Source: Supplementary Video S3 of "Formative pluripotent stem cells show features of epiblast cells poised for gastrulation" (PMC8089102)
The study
The authors grow mouse pluripotent stem cells in 3D Matrigel culture with Activin A, Fgf2 and the Wnt/β-catenin inhibitor XAV939. They compare these cells (called fPSCs) with other mouse pluripotent cells and with the early embryo, and test which cell types they can form.

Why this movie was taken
It is part of the test of mesodermal differentiation. fPSCs were put through a cardiomyocyte differentiation protocol; the related figure gives 7–8 days of differentiation. The live cells were loaded with the calcium dye Fluo-3 AM (green, brighter when free calcium inside the cell rises) and filmed on a confocal imaging system with 488 nm excitation. There is one panel and one colour, with no separate marker for cell identity, membrane or nucleus. The mouse line used is not stated for this movie. The printed clock runs from 0 to 59.867 s over 295 frames, so about 0.2 s apart if evenly spaced. Scale bar 20 µm.

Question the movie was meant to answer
Does the calcium signal in these cells change over time, and if so where and with what pattern?

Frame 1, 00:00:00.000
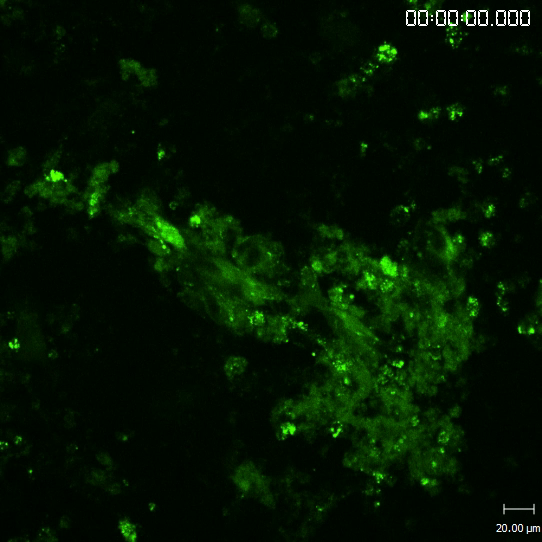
These are descendants of mouse fPSCs after about a week of a cardiomyocyte protocol, and the test is whether any of them now cycle calcium as heart muscle does. In cardiomyocytes generally, an action potential opens L-type calcium channels, the entering calcium triggers ryanodine receptors to release more from the sarcoplasmic reticulum, and SERCA and the sodium–calcium exchanger then clear it. In immature cells, pacemaker currents and spontaneous store release can start this cycle without a stimulus, and gap junctions can spread it to neighbours. Living cells cleave Fluo-3 AM and trap the dye, so each cycle should appear as a cytosolic flash.

At the start, the cells form an irregular, connected aggregate, with elongated cells along the arm that tapers away from its broad mass. Most of them hold a dim, diffuse cytosolic Fluo-3 signal, consistent with low free calcium, while one spindle-shaped cell in the arm is clearly brighter. It may be caught mid-transient, or may simply hold more dye or have a higher resting level; a single frame cannot tell. The scattered rounded bodies with intense puncta are probably stressed or dying cells, or dye trapped in organelles, so their brightness need not mean cytosolic calcium. Shape alone does not identify cardiomyocytes; rhythm and synchrony will be more informative.

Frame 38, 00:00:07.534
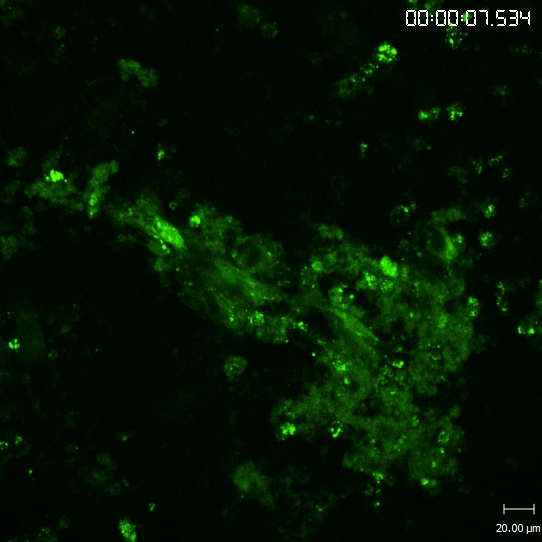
A subset of cells now cycles calcium spontaneously and together, as coupled immature cardiomyocytes would. Elongated cells along the arm, up to where it meets the broad mass, flood with cytosolic calcium three times, at about 1.0, 2.4 and 5.1 s. Most are near baseline again by 1.8, 3.7 and 6.3 s, so SERCA and the exchanger are probably emptying the cytosol between releases. Gap junctions could explain the shared timing, and a ring-shaped neighbour and a rounded cell at the far edge of the mass join all three beats. The first cycle lasts only about 1.4 s and the second about 2.65 s, so the rhythm is uneven.

In the first and third beats the mid-arm cells and the elongated cell entering the mass fill ahead of the outer tip, ring-shaped and far-edge cells, which peak within about 0.2 s of them. The spindle cell clears more slowly, and its initial brightness now looks like its resting level, since it returns there.

A crescent-shaped cell at the mass's upper edge makes briefer flashes, one within about 0.4 s of each beat and others between beats, so it may be loosely linked. Most of the mass and the punctate bodies stay unchanged.

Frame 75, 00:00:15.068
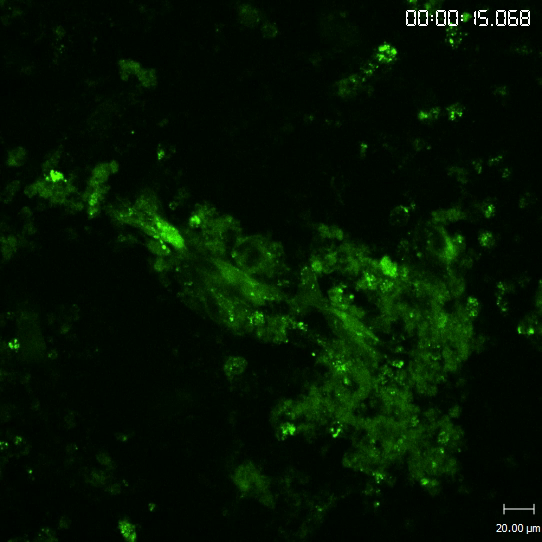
The coupled cells beat three more times, at about 8.2, 10.4 and 13.1 s, and every beat reaches the whole network. The mid-arm cells and the elongated cell entering the mass fill first, and the outer tip, ring-shaped and far-edge cells follow within about 0.2 s. Most cells lose three quarters of their rise within about 0.6 s, but the spindle cell needs about 1 s. It and the small cell against its flank are therefore the last to look bright, at 8.8 and 13.8 s for example, as slow tails of shared beats rather than private releases. The spindle cell's persistent brightness between beats again looks like a resting level or heavier dye loading.

The cycles last about 3.05, 2.25 and 2.65 s, so pacing is spontaneous but uneven, perhaps because diastolic depolarisation or store refilling varies. The crescent-shaped cell again flashes once close to each beat, ahead of the first and with the second, and once between beats. That pairing suggests an electrical link or a shared driver, although no visible process joins it to the arm. Most of the broad mass stays quiet.

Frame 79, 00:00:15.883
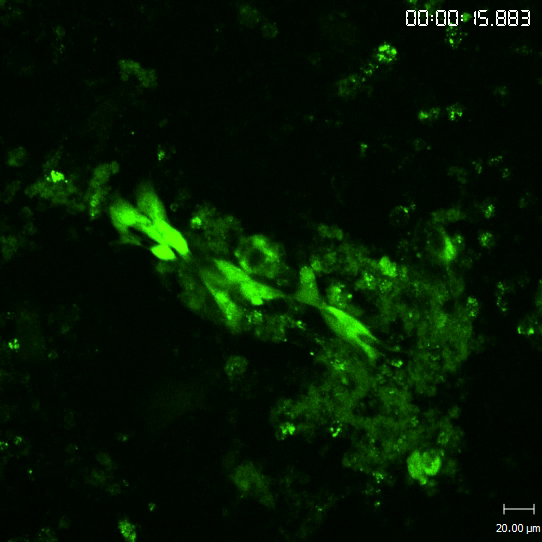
The network fires another shared calcium transient about 2.85 s after the last one, and its upstroke spans two frames. The arm is still near rest at 15.475 s. By 15.679 s the mid-arm cells, the elongated cell entering the mass and the small cell against the spindle cell's flank have risen partway, while the ring-shaped, wedge-shaped and far-edge cells have barely begun. By 15.883 s the whole arm is flooded, the tip cells most strongly, and these followers have joined.

A partial rise and then a surge within about 0.2 s suggests regenerative release, probably triggered by an action potential and synchronised through gap junctions; the partial rise may simply be the upstroke caught partway. The mid-arm and elongated cells again lead, so activation probably does not begin at the tip, though heavier dye loading could reveal their rise sooner and line-by-line scanning could distort the order slightly. The crescent-shaped cell flashes at 15.679 s, just before the arm's surge. Most of the mass does not respond, so the excitable network remains a minority of cells.

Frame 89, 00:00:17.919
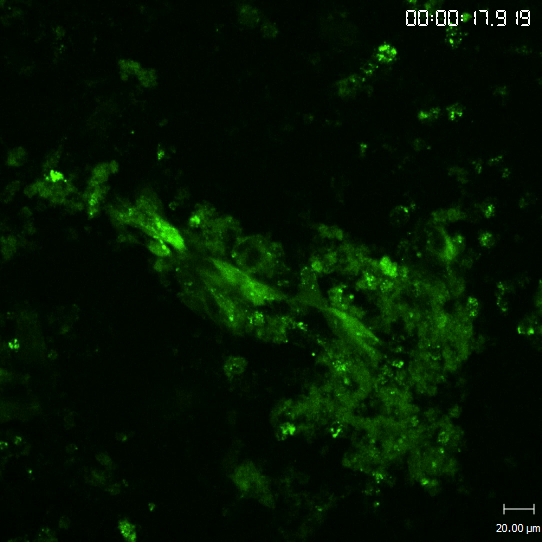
The arm cells clear one calcium transient and begin the next, completing a full cycle. The rounded cell at the mass's far edge and the wedge-shaped cell have lost most of their rise by 16.290 s, when the mid-arm cells are about halfway down. The spindle and flank cells are still full then; the flank cell drops at 16.493 s, but the spindle cell decays over more than a second and is only just settling when the next beat starts. It may pump calcium out more slowly, or heavier dye loading may prolong its signal.

After a quiet phase, the mid-arm and flank cells and the elongated cell entering the mass rise partway again at 17.919 s, about 2.2 s after their previous upstroke, consistent with spontaneous pacemaking. The ring-shaped and wedge-shaped cells have barely responded and the far-edge cell not at all, as at the previous onset, so they probably follow. The crescent-shaped cell flashes at 17.308 s, while the arm rests, so it does not depend on a network beat to release calcium.

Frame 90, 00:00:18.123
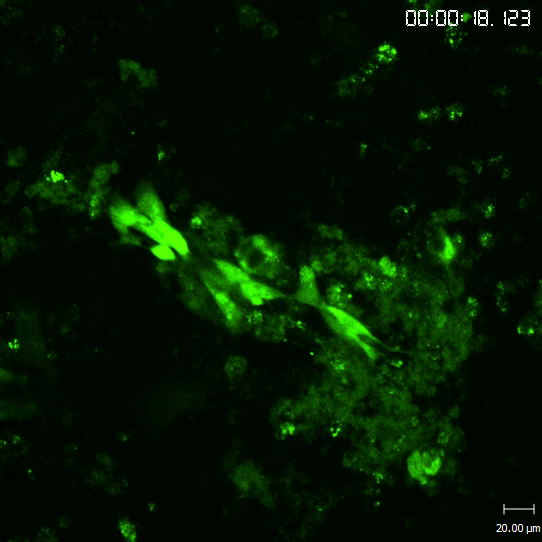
The network completes its beat: within about 0.2 s the tip cells go from a modest rise to flooded with calcium, the mid-arm cells and the elongated cell entering the mass brighten further, and the ring-shaped, wedge-shaped and far-edge cells join. The same members reach this state about 2.2 s after the previous flood, with the mid-arm ahead of the followers again, so rhythm and recruitment both repeat. The crescent-shaped cell flashes in the same frame.

The responders span roughly 250 µm. In cardiomyocytes, calcium waves carried by diffusion and store release travel at about 50–100 µm/s (PMC13754233), too slow for this, so an action potential spreading through gap junctions is more likely. The far-edge cell lies beyond apparently silent cells, so out-of-plane cells or thin processes probably connect it. Spread outward from mid-arm is possible, but line scanning could exaggerate that order. Most of the mass stays quiet.

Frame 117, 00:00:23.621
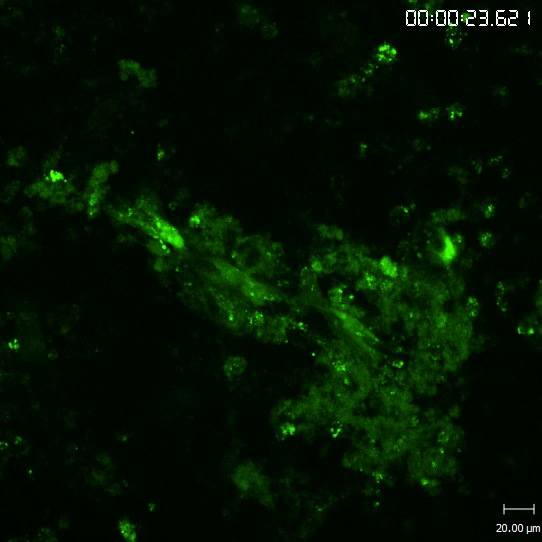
The coupled cells clear their last beat, fire once more and then rest, so pacemaking persists but is not regular. The arm apart from the spindle cell is near baseline by 19.141 s, and its mid-arm, spindle and flank cells fill at 20.771 s, about 2.65 s after the previous flood. The ring-shaped and far-edge cells are only partly raised then and peak one frame later, so they follow rather than drop out.

At 21.789 s only the spindle cell stays clearly raised, a slow tail like those seen before, and by 23.621 s it too is at rest. No further beat has come about 2.85 s after the last upstroke, so this interval is the longer one, perhaps because diastolic depolarisation or store refilling varies.

Meanwhile, the crescent-shaped cell flashes about every 1.2–1.6 s: once with the beat, and at 19.751, 22.196 and 23.621 s while the arm is quiet. The tissue around it does not move during these quiet-phase flashes, so it is probably releasing calcium itself. Such a rise need not be cardiac.

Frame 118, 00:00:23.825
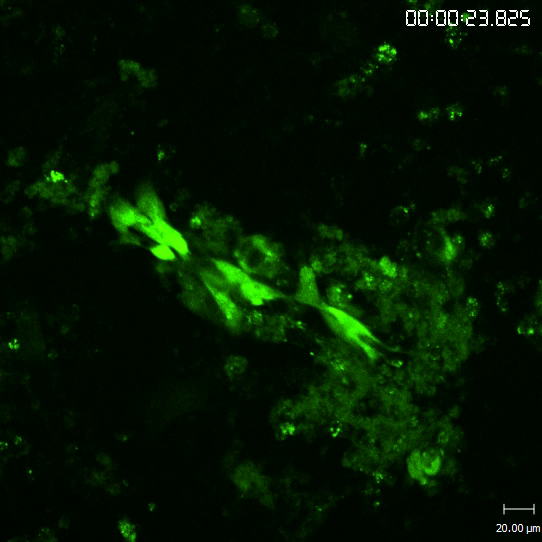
The coupled cells end their pause with another network-wide beat, going from rest to calcium-flooded within one frame interval of about 0.2 s. The tip cells, mid-arm cells and the elongated cell entering the mass fill together, and the ring-shaped, wedge-shaped and far-edge cells are already raised. A nearly uniform signal swamps the puncta visible at rest, so this is free calcium rising throughout the cytosol, probably regenerative store release triggered by an action potential.

Earlier, mid-arm cells led by a frame, but here leaders and followers respond within the same interval. Any conduction delay is therefore short, which supports electrical coupling but leaves the pacemaker site unresolved. The cycle lasts about 3.05 s. Silent tissue on either side of the arm is drawn toward it by about 1 µm as calcium rises, while isolated bodies stay still, so the cells are probably contracting.

The crescent-shaped cell flashed one frame earlier and is already dim, just as it dims after flashes without a beat, so this is the end of its own brief transient. Leading this beat makes it a possible trigger, but its other flashes raised no beat. Most of the mass remains quiet.

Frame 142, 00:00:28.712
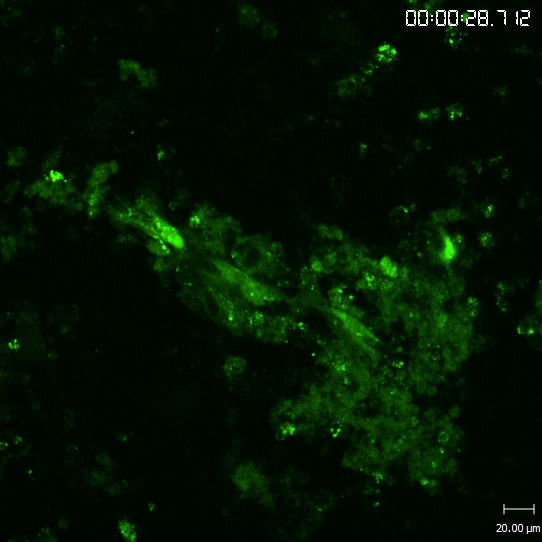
The coupled cells clear one beat, complete another sooner than the last, and probably begin a third, so pacemaking stays irregular. Mid-arm cells and the ring-shaped, wedge-shaped and far-edge followers are near baseline by 24.639 s, with the spindle cell a little slower. The next flood comes at about 26.06 s, a cycle of about 2.25 s. By 26.268 s the mid-arm and wedge-shaped cells are already past their peak while the tip cells remain full.

After another rest at 27.897 s, the mid-arm cells and the elongated cell entering the mass rise modestly at 28.712 s, while the followers stay quiet. A decaying beat would leave the spindle cell most raised, so this is more likely an onset, again with mid-arm leading.

The crescent-shaped cell flashes at 25.046 s between beats, with the 26.06 s beat, at 27.490 s between beats, and strongly again just as the arm begins to rise. Having one flash beside every beat so far and usually one between, it looks coupled to the network at roughly two flashes per beat.

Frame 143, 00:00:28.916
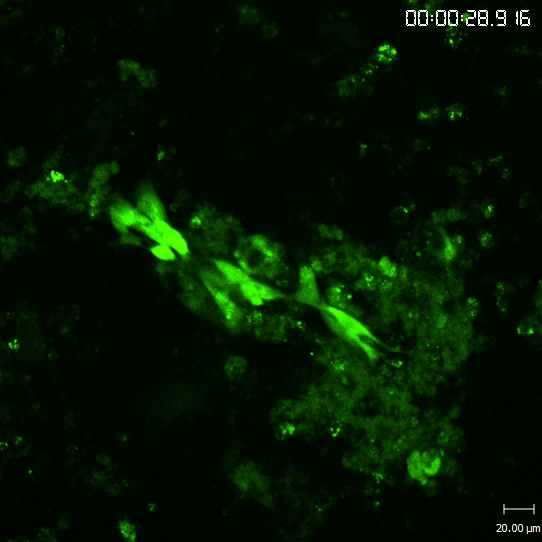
The suspected onset proves to be a true beat: within about 0.2 s the coupled cells go from a modest, mainly mid-arm rise to a network-wide calcium flood. The spindle and flank cells fill most strongly, while the ring-shaped, wedge-shaped and far-edge cells, quiet one frame ago, join. The two cycles since the 23.825 s flood lasted about 2.25 and 2.85 s, so pacemaking has not settled on one rate.

The wedge-shaped cell lies beside the mid-arm cells, so a horizontal line scan would sample them almost together. Its lag is therefore probably real, fitting delayed recruitment through gap junctions or slower store release, though weaker dye loading could hide an early rise.

The crescent-shaped cell dims as the arm fires, repeating the 23.825 s sequence. It dims equally fast after flashes that come while the arm is still, so this is its own short transient ending rather than contraction shifting it out of focus. Its flash again slightly precedes the beat, which suggests a link with the network without showing which drives which.

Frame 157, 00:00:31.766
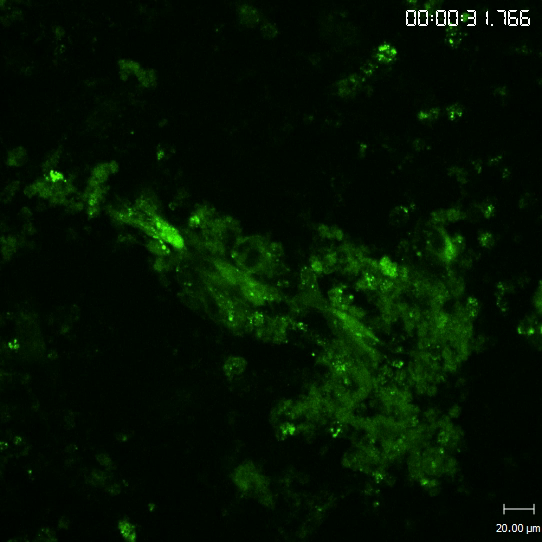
The coupled cells clear their beat, but part of the network releases calcium a second time before it has emptied. By 29.323 s the wedge-shaped and far-edge cells have lost most of their rise, while the mid-arm and ring-shaped cells remain partly raised and the spindle and flank cells stay full. At 29.527 s the elongated cell entering the mass brightens again, and the far-edge cell refills and stays bright at 29.730 s, when the crescent-shaped cell also flashes. This premature release, about 0.6 s after the flood, is probably an early action potential that reached cells still partly refractory or short of stored calcium; a store-driven afterdepolarisation could also start it.

The network then rests, with the spindle cell's slow tail last to clear. No new flood appears through 31.766 s, so the interval already exceeds 2.85 s, perhaps because the extra release delayed pacemaking or store refilling. The silent tissue beside the arm, drawn inward during the beat, returns to its resting position by about 30.3 s, consistent with relaxation after contraction. The crescent-shaped cell flashes once more at 31.156 s while the arm rests.

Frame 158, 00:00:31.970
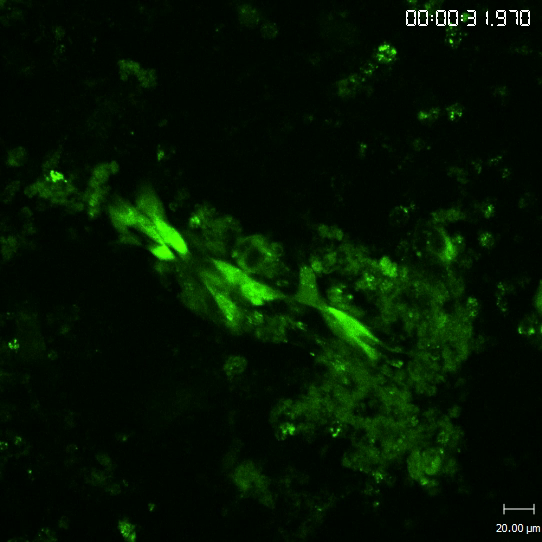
The coupled cells end their rest with another regenerative beat, going from resting calcium to flooded cytosol within about 0.2 s. The spindle, flank and mid-arm cells, the elongated cell entering the mass and the wedge-shaped cell are already near their peak, while the ring-shaped and far-edge cells are only partway up. These last two are probably caught early in their rise, again fitting later recruitment.

This flood comes about 3.05 s after the last main one, and cycles so far range from roughly 1.4 to 3.1 s. Older mouse stem-cell-derived ventricular-like cardiomyocytes beat faster, near 1.7 Hz (PMC6042741); immaturity, cool recording conditions or calcium buffering by the dye could slow it here.

The silent tissue flanking the arm has begun to move toward it, by up to about half a micrometre, while isolated bodies stay put. That favours local contraction over whole-field drift and does not depend on brightening at the cells' own edges. The crescent-shaped cell is only beginning to rise, so it does not lead this beat.

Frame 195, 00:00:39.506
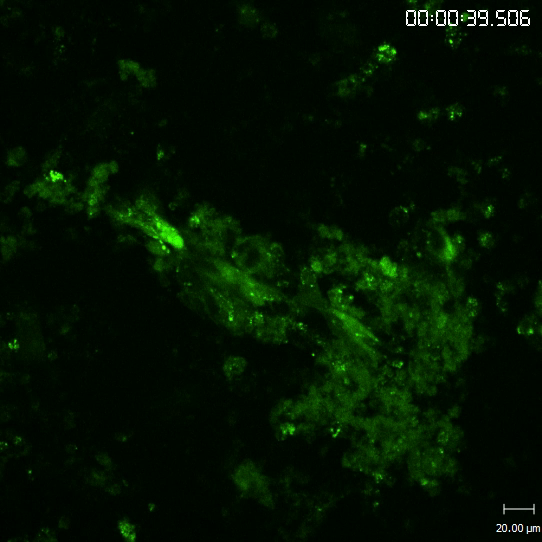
The coupled cells rest, then fire two beats in close succession before resting again, so their pacemaking is irregular in both directions. After the 31.970 s flood, the arm is near rest at 33.192 and 34.414 s, and a network beat follows at about 35.2 s. By 35.839 s the mid-arm cells have largely cleared while the spindle and flank cells are still full, the usual clearance order.

The next upstroke is under way at 37.061 s, when the mid-arm cells and the elongated cell entering the mass are already filling, and the whole network peaks at about 37.3 s. The cycles last roughly 3.25 and then 2.05 s. Variable diastolic depolarisation or an extra trigger could advance a beat. The mid-arm cells reach almost the same peak after the short cycle as after the long one, so their stores had probably refilled largely within 2 s.

The crescent-shaped cell flashes close to both beats and also once between them, keeping roughly two flashes per beat. The spindle cell's end again sits several micrometres back at rest, fitting relaxation.

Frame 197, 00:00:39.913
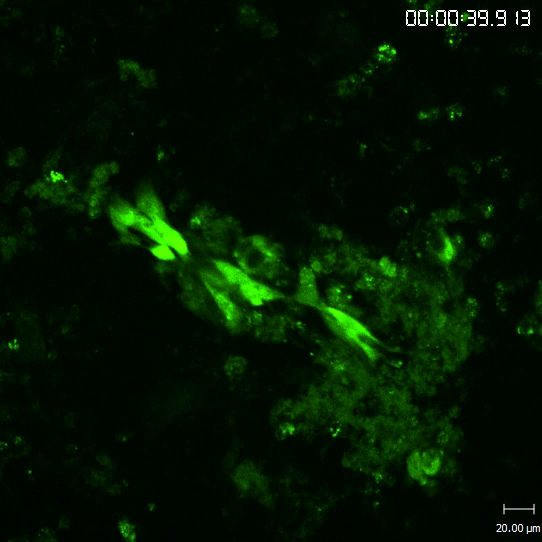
The coupled cells end another rest with a regenerative, network-wide beat. They are still at resting calcium at 39.709 s, and by 39.913 s the spindle, flank and mid-arm cells and the elongated cell entering the mass are flooded. The ring-shaped, wedge-shaped and far-edge followers have also joined, though more weakly. The whole recruitment therefore fits within about 0.2 s, as expected if an action potential crosses gap junctions and triggers store release in each cell.

No mid-arm or flank cell brightens clearly beforehand, so the partial rises seen one frame before other floods were probably the upstroke caught partway.

This flood comes about 2.65 s after the last, so the short cycle did not start a lasting acceleration. The spindle cell's end again advances several micrometres as calcium rises, and the tissue flanking the arm is drawn toward it by about 1 µm, fitting excitation–contraction coupling. The crescent-shaped cell gives no flash just beforehand but rises in the same frame as the arm, so it joins this beat rather than leading it.

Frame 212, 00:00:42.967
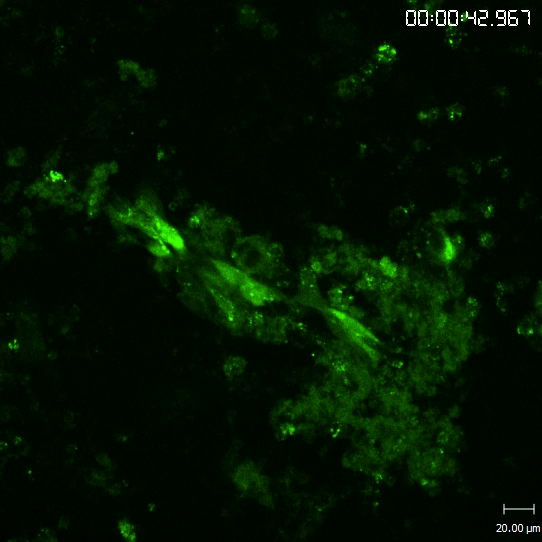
The coupled cells clear their beat in the familiar order, rest for about 2 s, and then probably begin another. Within 0.4 s the elongated cell entering the mass and the far-edge cell have lost much of their cytosolic calcium, while the spindle and flank cells are still full. By 40.931 s only the spindle cell stays clearly bright, near its usual resting level. The arm shows no clear climb through 42.356 s, when stores are probably refilling.

At 42.967 s the mid-arm cells and the elongated cell rise, the flank cell rises modestly, and the followers stay nearly quiet. A decaying beat would leave the tip cells fullest, so this is more likely an onset with mid-arm leading. The partial rise therefore recurs, though it may still be an upstroke caught partway. No beat could easily hide in these gaps, so the cycle lasts about 3 s.

The crescent-shaped cell flashes at 41.542 s without a prompt beat and again from 42.763 s, just before this onset. That repeats its usual pattern of one flash mid-rest and one beside the beat.

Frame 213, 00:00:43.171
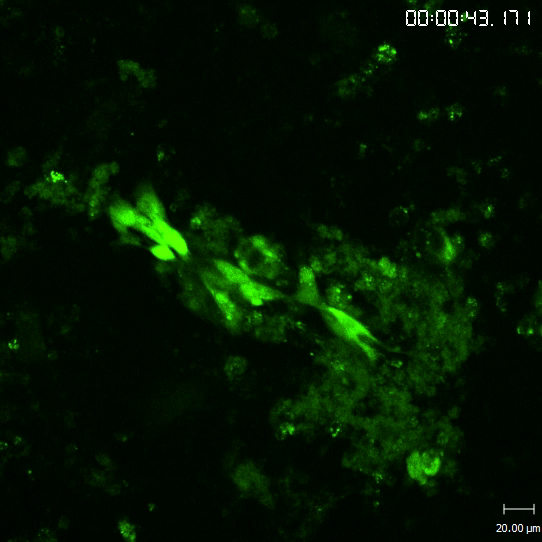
The suspected onset becomes a full beat: within about 0.2 s the coupled cells go from a partial, mainly mid-arm rise to network-wide calcium release. The spindle, flank and neighbouring tip cells surge most, while the already raised mid-arm cells climb less, and the ring-shaped, wedge-shaped and far-edge cells join from near rest. The cycle lasts about 3.25 s, on the slow side of this irregular rhythm.

This partial-then-full sequence has now recurred several times. If scanning runs from the tip toward the far edge, an upstroke starting mid-scan could make mid-arm seem to lead the tip cells. It would not explain the far-edge cell, scanned last yet still quiet at onset, so its lag is probably real, fitting delayed recruitment.

The spindle and flank cells shift several micrometres as they fill, and tissue on both sides is drawn toward the arm by about 1 µm, again consistent with contraction. The crescent-shaped cell dims as the arm fires because its own brief flash, which led this beat, is ending. After long rests it tends to flash just ahead of the arm, so it could help trigger such beats, or both could answer a common driver.

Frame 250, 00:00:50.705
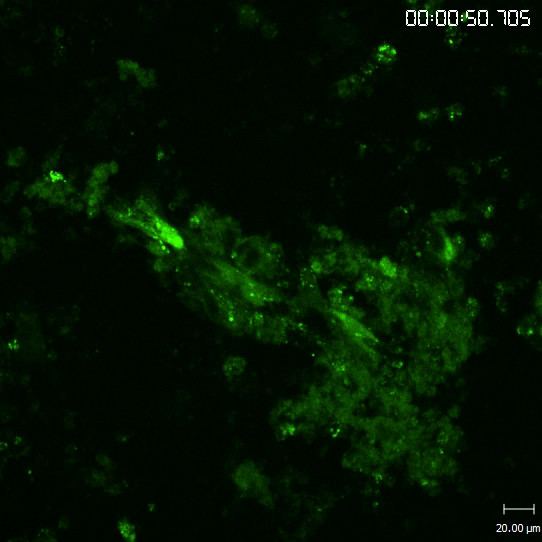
The coupled cells clear their beat, fire two more network beats and then rest again. The arm is near resting calcium at 44.393 and 45.614 s, then floods at about 46.0 s, with the ring-shaped and far-edge cells joining. By 46.836 s only the spindle cell is clearly bright, its usual slow tail.

The next beat begins with a partial mid-arm and elongated-cell rise at 47.854 s and peaks at about 48.06 s. At 48.261 s tip, mid-arm, ring-shaped and far-edge cells are all still raised, but slightly past their peak. The cycles last about 2.85 and then 2.05 s, within the known range, so no long pause occurred.

By 50.705 s the punctate resting pattern is back and the spindle cell's end has retracted, consistent with relaxation. The mid-arm and elongated cells glow faintly, too weakly to call an onset. The crescent-shaped cell flashes just ahead of the first beat and with the second, and once in each rest between, so its two-per-beat pairing continues.

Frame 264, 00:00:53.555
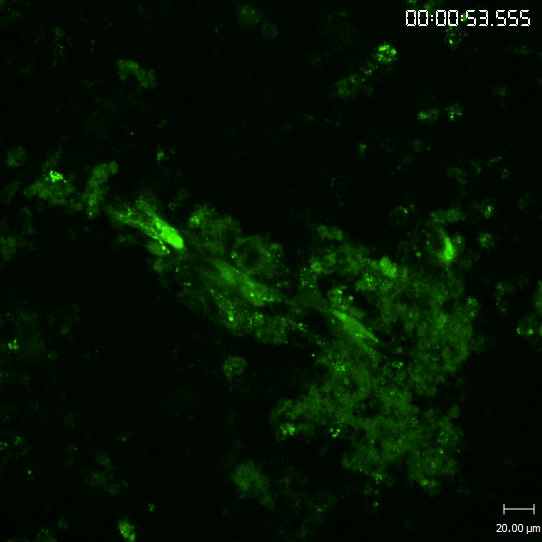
The coupled cells fire another network-wide beat, mostly clear it within about 0.6 s and then rest for roughly 2 s. At 51.112 s the tip, mid-arm and elongated cells are flooded with calcium, and the ring-shaped, wedge-shaped and far-edge cells have joined. That is about 3.05 s after the previous beat, with the same recruitment. By 51.723 s most cells are near baseline, while the spindle cell still holds about a quarter of its rise and settles over the next half second or so.

Through 53.555 s no beat appears, but calcium in the mid-arm and elongated cells seems to creep up from its post-beat low to the faint glow seen just before this beat. A similar small climb in the elongated cell precedes most earlier beats, while the other cells are flat or still falling. Slow store leak or calcium entry during diastolic depolarisation could do this. Refocusing on relaxation is less likely, because the tissue has already returned to its resting position while the climb continues.

The crescent-shaped cell flashes with the flood, again at 52.537 s while the arm rests, and begins another rise at 53.555 s.

